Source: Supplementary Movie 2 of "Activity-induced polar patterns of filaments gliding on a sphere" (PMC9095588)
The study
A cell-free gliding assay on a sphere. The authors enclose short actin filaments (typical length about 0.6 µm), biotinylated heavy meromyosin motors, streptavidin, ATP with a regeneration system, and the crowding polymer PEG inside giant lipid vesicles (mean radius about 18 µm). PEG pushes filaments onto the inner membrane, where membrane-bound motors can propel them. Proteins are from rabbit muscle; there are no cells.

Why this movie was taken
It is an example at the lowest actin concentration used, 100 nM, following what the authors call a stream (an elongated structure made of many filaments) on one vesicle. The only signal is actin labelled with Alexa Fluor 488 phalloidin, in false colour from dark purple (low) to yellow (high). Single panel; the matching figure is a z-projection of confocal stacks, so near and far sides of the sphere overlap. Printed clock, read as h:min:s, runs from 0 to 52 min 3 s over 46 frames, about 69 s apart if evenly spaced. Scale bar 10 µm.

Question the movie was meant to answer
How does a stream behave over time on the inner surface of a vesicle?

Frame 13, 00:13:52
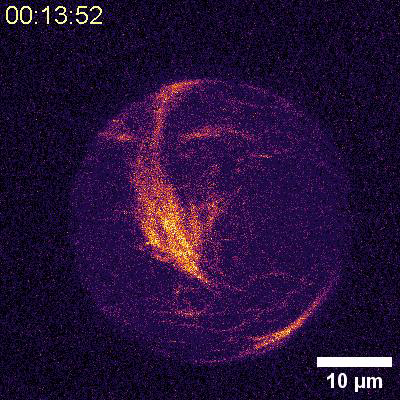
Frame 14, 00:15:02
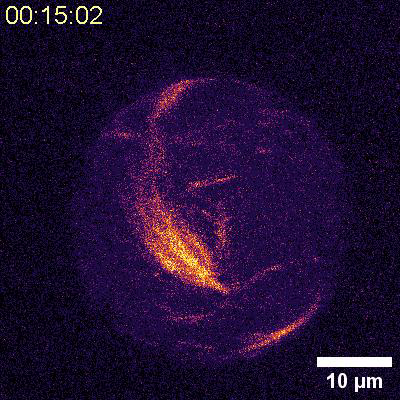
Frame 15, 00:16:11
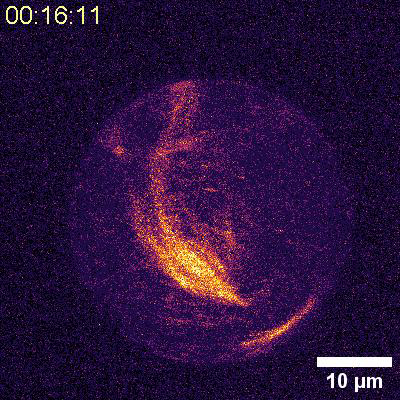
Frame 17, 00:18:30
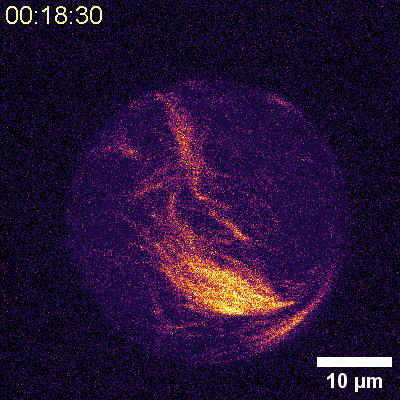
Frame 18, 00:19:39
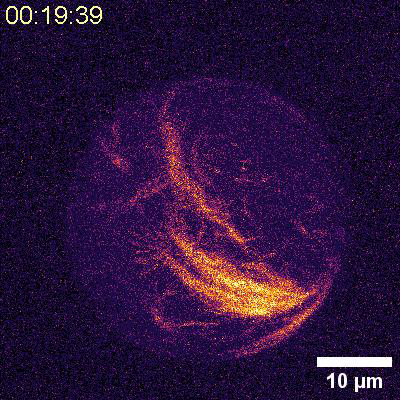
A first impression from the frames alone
The opposing left-rim patch may survive the encounter, reverse heading and travel as a small second stream until the end. The notes treat the left patch and the later lower-left strand as separate. Read in order, one faint streak can be followed almost continuously. It turns off the left rim around 12:43-13:52 and stays as a short curved streak inside the upper-left rim until 20:49. It shifts with the whole-pattern turn at 21:58, then passes left of centre at 24:17-28:55 and lower left at 32:23-38:10, and is near the bottom at 52:03. It keeps roughly 11-13 µm from the projected centre and mostly lies along its path. The patch first climbed against the stream, but the streak then descends in the stream's rotational sense. The encounter may therefore have turned this group round instead of absorbing or destroying it. After the turn it covers very roughly 25-30 µm in about 36 min, including the 21:58 step. That is near 0.01-0.02 µm/s and mostly slower than the main stream. Inference: collisions imposed the stream's heading, and a small group can persist without being captured.

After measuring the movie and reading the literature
Side streak's history breaks at a sudden jump
A faint patch of gliding actin filaments and a later thin strand on the same vesicle are both real, but the pattern jumps between two frames, so this movie cannot show whether they are one group that turned round and survived.

Short actin filaments glide on the inside of a lipid sphere, and one large stream dominates this movie. The reader proposed that a small patch met this stream, turned round and lived on as a second stream. Three tests are needed: the same strand across the jump at 20:49-21:58, the same face, and filament heading. The first is undecided and the other two cannot be run on this projection. It is one event on one vesicle.

What is seen: in the first 12 min a rim patch climbs at about 17 nm/s. A faint streak then lies inside the upper-left rim in frames 13-19, moving at about 13 nm/s net. From frame 24 a strand moves at about 11 nm/s net and brightens several-fold. The stream's published speed is 40-50 nm/s. The late strand is clear, but in most frames from 14 to 28 random windows match the streak's peak 17-32% of the time, so the middle of the track rests on guided choice.

The pattern jumps at 21:58. Of 45 intervals this has the lowest image correlation, 0.773 against a median of 0.934, and the only fitted rotation above 16°. By one other score frames 1-2 are slightly worse. No comparable jump was seen in three other movies.

Does the jump break identity? The fitted rotation misses the frame 20 streak by at least 55 px, against at most about 18 px for the better face in 23 other intervals, and traces it to other places. But that fit is a poor predictor: on ordinary intervals it does no better than assuming no motion, and its predicted landing places at frame 20 are empty. A smaller turn of 16°, favoured by in-plane and two-face fits, would leave the patch about 3 µm from the new streak. So evidence goes both ways. I put a switch at about 45%, the reader's reading at about 25%, and one group carried without reversal at about 20%.

The cause of the jump, and any effect of the encounter on heading, are untested. The authors note that low speeds are hard to separate from vesicle rotation. Their text already says streams slow and reorient at obstacles and align on collision. Figs 3a, 3d and 3h mark only the main stream; Fig. 4b and Supplementary Fig. 6 do not settle the matter. If true, survival of an uncaptured small group would be a new case of a known kind. The original stacks would decide it.

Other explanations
1. As claimed, one group, turned by the encounter, uncaptured (about 25%). For: a nearest-peak track exists; a 16° in-plane turn puts the patch about 3 µm from the frame 20 streak (arithmetic); a 20° roll of the near face would carry the frame 19 streak and lower corner strand onto a streak and a rim arc seen in frame 20 (inference). Against: weak peaks in frames 14-28, steps at 12-13 and 19-20, near loss at 22-25 (local excess 4-11 LUT units), no heading marker.
2. One group but no reversal of filaments: rolling or carriage with the pattern moves it inward and down (about 20%). For: fitted pattern rotation runs in that sense in frames 11-19 (rx -4 to -6°); the authors name vesicle rotation as a confound. Against: cumulative fit overshoots, (-74,7) or (-136,-40) predicted, (-86,-55) observed.
3. The patch kept its heading and is the arc that runs over the top in frames 25-38 (about 5%). Nothing links it through frames 13-24.
Remaining about 5%: other. Duplicates are excluded; drift is removed.

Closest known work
PMC9095588 (source, opened in passages) is the nearest: same movie, states reorientation at obstacles and polar alignment on collision. Left as new, if true: one small group surviving separately after meeting a larger stream.
PMC5489493 (opened in passages): planar actomyosin assay, polar clusters that lose and recruit filaments; high density, weak collisions, no sphere.
PMC8668962 (opened in passages): simulated filaments in a vesicle, caps collide, merge and split; no gliding motors.
PMC7749307 (search abstract only): polar and nematic actin patterns; not opened.
The authors' PNAS 2021 planar membrane study (cited) was not found and not read.

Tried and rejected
My first conclusion that the rotation fit shows a probable identity switch: weakened, because the same fit is no better than 'stays still' on ordinary intervals and its predicted landing places are empty. Rigid roll over frames 13-19, 20-29, 24-34 and 34-46: missed on both faces, mostly by tens of px. Two-face ridge fit: mirror solutions of equal score. In-plane turn of 46°: lines up the upper strand but correlates poorly. Brightness as a fingerprint: LUT inversion is noisy and local excess varies 4-38.

